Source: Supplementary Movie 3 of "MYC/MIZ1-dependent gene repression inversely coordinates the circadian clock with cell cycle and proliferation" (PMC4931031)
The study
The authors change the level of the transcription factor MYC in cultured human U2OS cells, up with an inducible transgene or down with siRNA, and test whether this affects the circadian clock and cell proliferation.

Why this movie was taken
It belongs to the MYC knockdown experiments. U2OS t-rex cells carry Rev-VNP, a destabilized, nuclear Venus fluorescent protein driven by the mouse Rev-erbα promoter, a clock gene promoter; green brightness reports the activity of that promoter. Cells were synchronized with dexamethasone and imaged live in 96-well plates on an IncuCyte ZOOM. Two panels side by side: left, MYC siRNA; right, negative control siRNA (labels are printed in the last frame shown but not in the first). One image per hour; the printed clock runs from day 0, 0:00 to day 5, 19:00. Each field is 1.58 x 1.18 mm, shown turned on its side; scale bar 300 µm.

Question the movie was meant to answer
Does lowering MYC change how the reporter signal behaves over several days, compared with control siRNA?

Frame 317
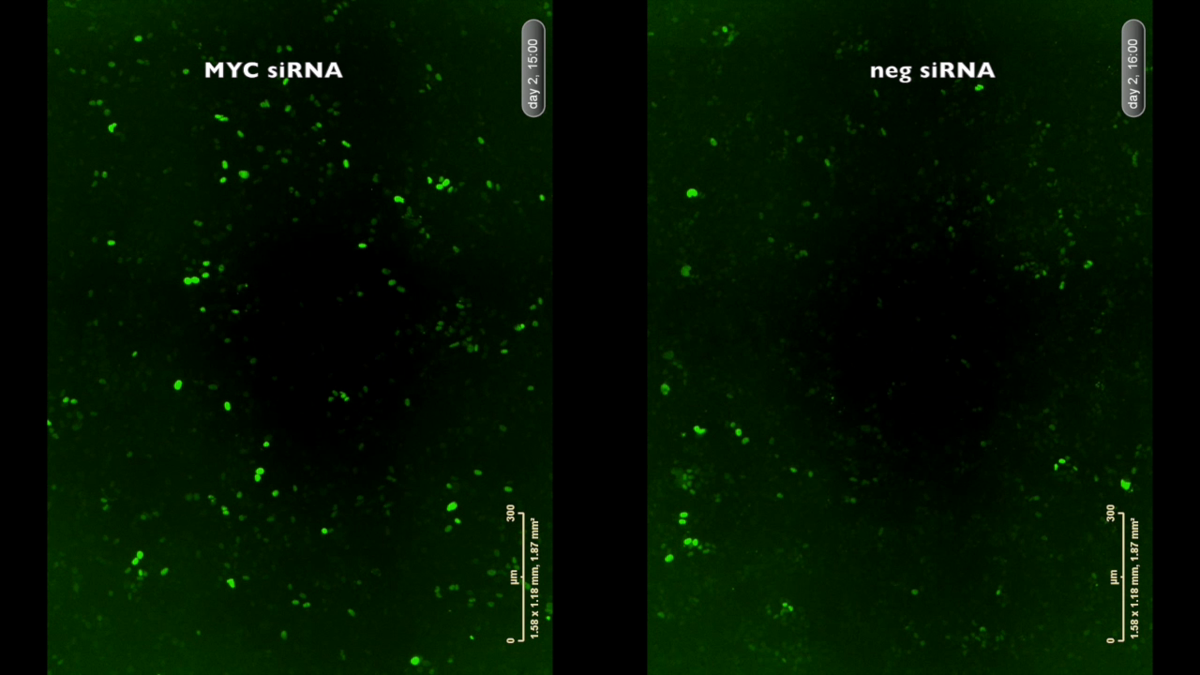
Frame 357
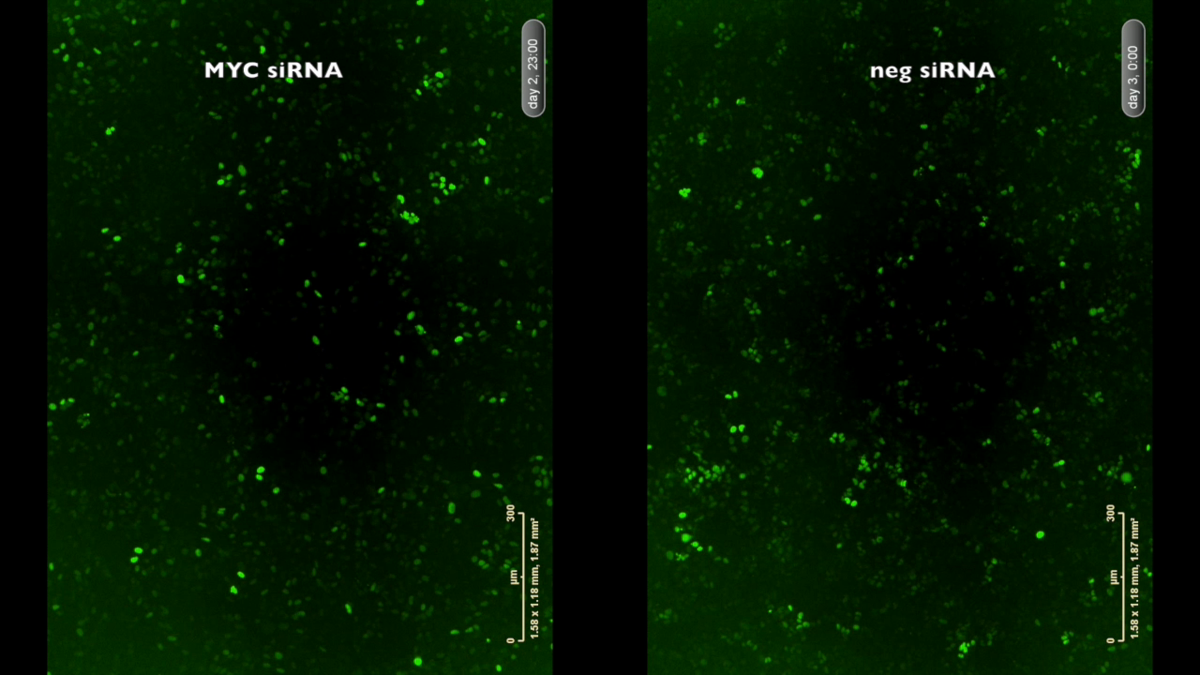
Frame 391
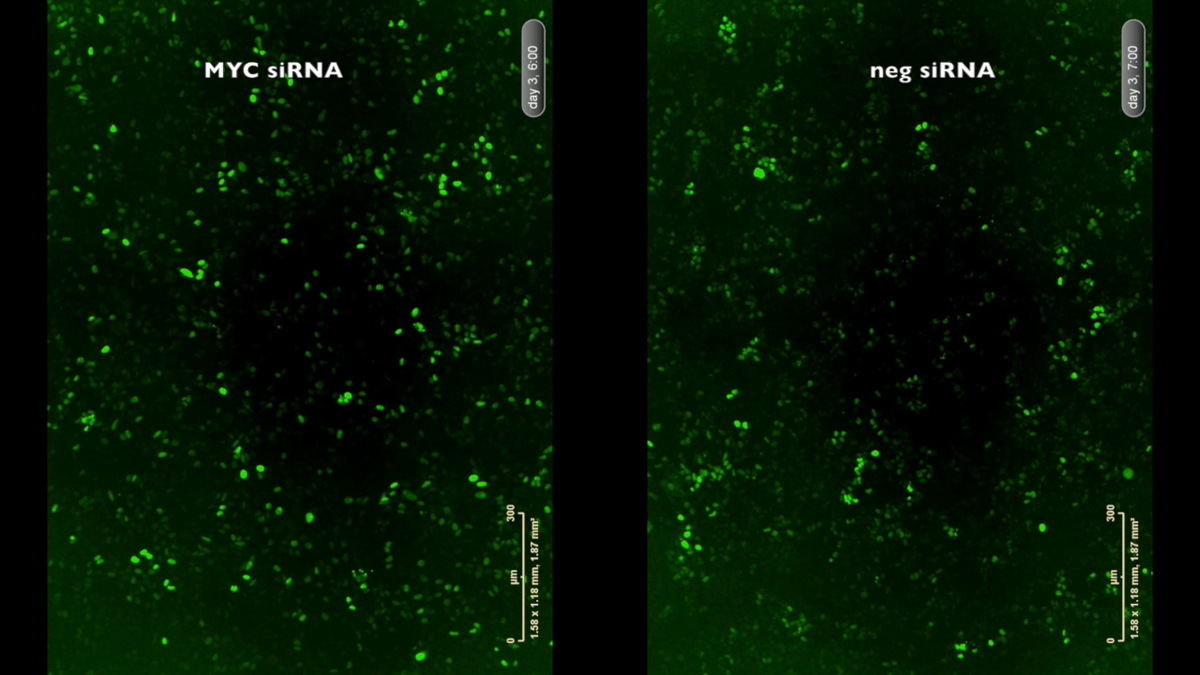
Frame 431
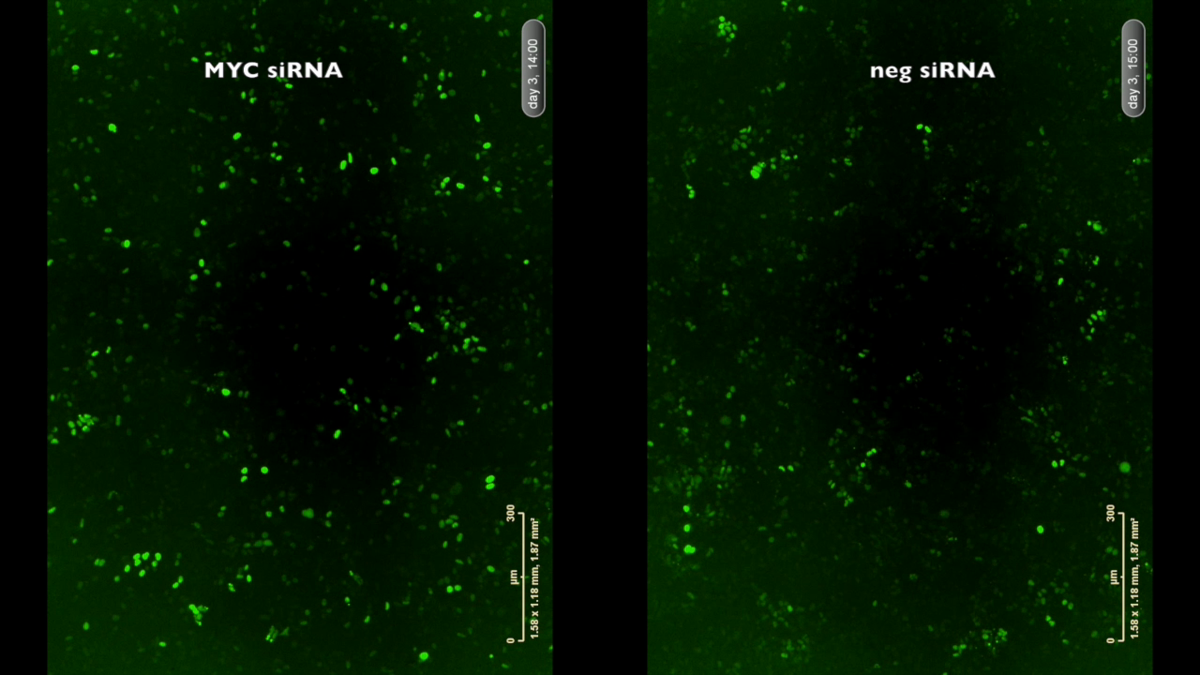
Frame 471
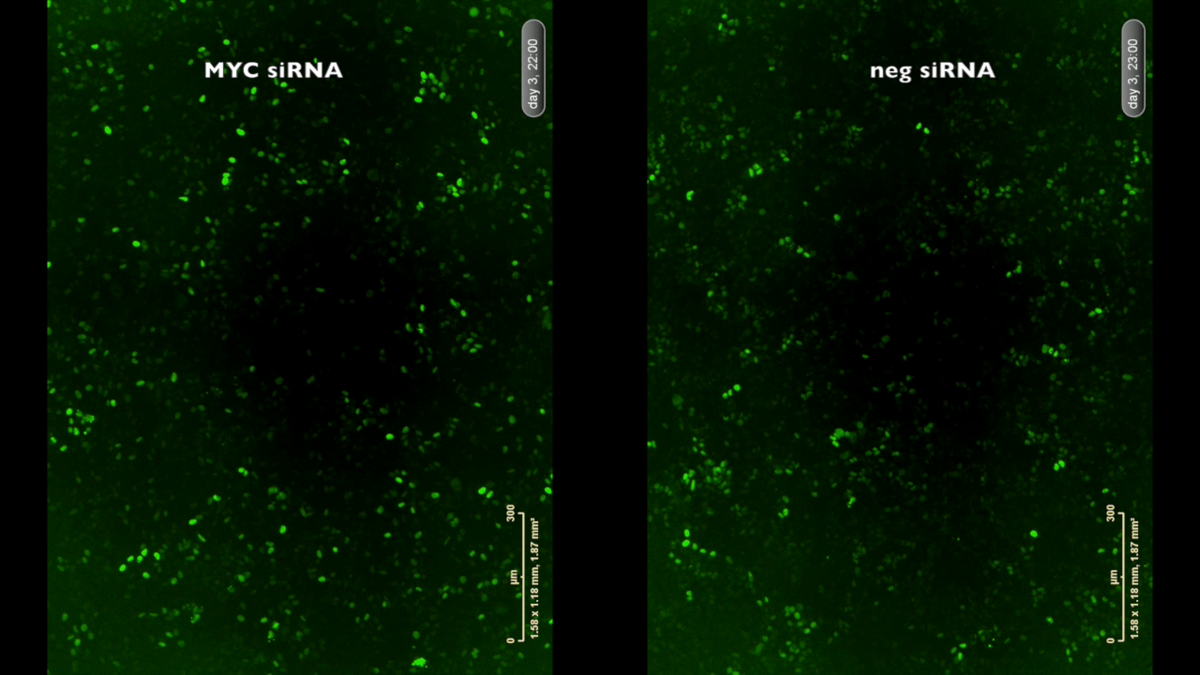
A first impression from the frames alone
A coherent group seems to cycle about 8-12 h behind its field over at least three cycles, beginning before the notes first described it. Seen: the group is bright near 113 h, faint near 127 h and bright again at 138-139 h. The contact sheets suggest this goes back further. The same location stays conspicuous at about 59-67 h and again at about 83-87 h, while surrounding nuclei sink to background. Field crests were near 52, 77, 101 and 129 h, so the group looks late by roughly 8-12 h at about 86, 113 and 138 h. Established: dexamethasone should reset most cells to a similar phase, and U2OS cells are thought to couple only weakly. Inference: a patch that stays offset and internally coherent could be a clone with a heritable phase or reporter delay, a patch that missed or answered the reset differently, or locally coupled cells. Cells migrate, so it is not proven that the early and late groups are the same lineage.

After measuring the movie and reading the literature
One cell cluster's daily glow drifts late
In a dish of cells whose daily clocks were reset together, the summed glow of one cluster about 0.2 mm wide was on time at the first peak and then later each day, but only about half of the cells that could be followed in it were clearly late.

Seen: the light of one island of nuclei in the MYC siRNA well falls progressively behind its field. The field crests at 27, 51, 77, 100 and 126 h; the island crests at 26, 55, 84 and 113 h and is still rising at 139 h. Troughs slip too, from no lag at 38 and 64 h to 5 h and then 13 h late. The lag therefore grows from zero, and the first reader's constant 8-12 h offset is not what the pixels show. Crowding is not the main cause, because individual nuclei dim and brighten while their number changes little.

The claim that the group is coherent is weaker. At the field's 100 h crest, 11 of 22 tracked crests in the island were at least 6 h late, against 108 of 344 equally bright nuclei elsewhere (p 0.06). At 51 and 77 h the counts were 7 of 19 and 11 of 23 (p 0.01 and 0.04, uncorrected, for a patch chosen by eye). Trough counts were not significant. Phases inside the island agree no better than in other boxes; what is unusual is that its brightest nuclei are late. Crest spacing in single tracks has a median of 24 h (n=12), against 23 h in the field (n=330), so a slower clock is not shown. Tracks are short and may swap in the crowd, which would blur these tests.

One apparent sister pair could be watched: born at 60-61 h, both dim near 72-73 h and brighten at 83-86 h, and one crests again at 112 h. Descent of the rest is untested, since nuclei vanish in troughs. My best reading is a mixed patch dominated by a few bright late lineages (about 45%), with an inherited slow clock less likely (about 22%).

The island stands out: 18 of the 19 progressively late boxes among 597 are this patch. But 5 of 550 occur in control siRNA, and an uninduced V393D control has a weaker patch. Knockdown is not needed, and one field per condition cannot test its influence.

The source paper plots this experiment only as whole-well averages (Supplementary Fig. 5b), as it does the related lines in Figs 2b and 4f. The nearest published result is that U2OS subclones differ in period from about 22 to 28 h, with a heritable part; clustered periods are known in hepatocytes. What is left is one mixed patch whose cause remains open. A constitutive nuclear marker and re-isolated cells would settle it.

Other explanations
1. A slow-clock clone, about 29 h against 25 h (about 22%). FOR: steadily growing lag of the summed light; box fit 30.5 h; verified tracks 4025, 4680, 4630 and 6206 have spacings of 27-31 h. AGAINST: all group spacings have median 24 h, n=12, no different from the field; patch mixed.
2. Ordinary desynchronization picked out by eye (about 15%). FOR: field coherence falls from R 0.88 to 0.37; late windows exist in every panel; 250 of 763 field crests are late at 100 h anyway. AGAINST: 18 of 19 progressive boxes fall in this one place, and the weighted lateness is extreme at 100 and 113 h.
3. Division timing coupled to the clock (about 6%). FOR: apparent divisions at 60-61 h and rounded cells at 74-76 and 97-99 h. Divisions not scored.
4. Different response to dexamethasone (about 5%). AGAINST: 0 of 7 group crests late at 27 h. FOR: 7 of 19 already late at 51 h, and ancestors untraced.
5. Local coupling (about 4%). AGAINST: R no higher than other boxes; late and on-time nuclei adjacent.
6. Gathering, turnover, saturation or background (about 3%). AGAINST: per-nucleus brightness cycles, troughs shift. A rising brightness trend may push crests slightly late.
MYC knockdown as the cause is not supported: one field per condition, and weaker patches occur in neg siRNA and V393D Ctrl.

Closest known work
Nearest: PMC7425987 (opened; Nikhil 2020): U2OS subclones of one founding culture have periods from about 22 to 28 h, partly heritable, partly stochastic. Same cell type; theirs is luciferase on separated clones. Left as new here: one patch in a mixed field whose summed light drifts late, with its cause untested.
PMC7289596 (opened; Li 2020): mouse fibroblasts oscillate independently; single-cell periods 21.6-27.8 h; clonal periods stable over 20 passages. No spatial patch.
PMC3911982 (opened): hepatocyte cultures show spatially clustered periods and phases, read as weak local coupling. Nearest spatial result; other cells and reporter.
PMC4299496 (opened; Bieler 2014): NIH3T3 divisions fall about 5 h before the Rev-Erbα-YFP crest and shift the clock.
PMC5749732 (opened): calls fibroblast coupling an ongoing debate.
PMC3315561 (abstract only): independent noisy fibroblast rhythms.

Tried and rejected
Measurements that went against a coherent slow group: crest spacing of single tracks no longer than the field's; phase agreement inside the box no higher than in other boxes; trough lateness not significant in any cycle; only 7 of 19, 11 of 23 and 11 of 22 crests late, with the late fraction reached by 3.9%, 5.5% and 10.9% of other boxes; 25 h cosine fits at 90-116 h gave 9 group phases from -1.3 to +12.2 h, median 3.7; cosine fits at 42-68 h and 66-92 h also widely spread. On 8 long tracks, 5 are brighter at 113 than at 101 h against 28% of 238 field tracks. Neighbour likeness without the group is absent in several windows, and two neg siRNA bins extend past sibling range.
Rejected: a fixed 8-12 h offset; crowding alone; brightness setting phase (correlation at most 0.24 in the MYC panel, near zero late).
Limits: automatic tracks are short and may swap in the crowded patch, which would blur both spacing and agreement.

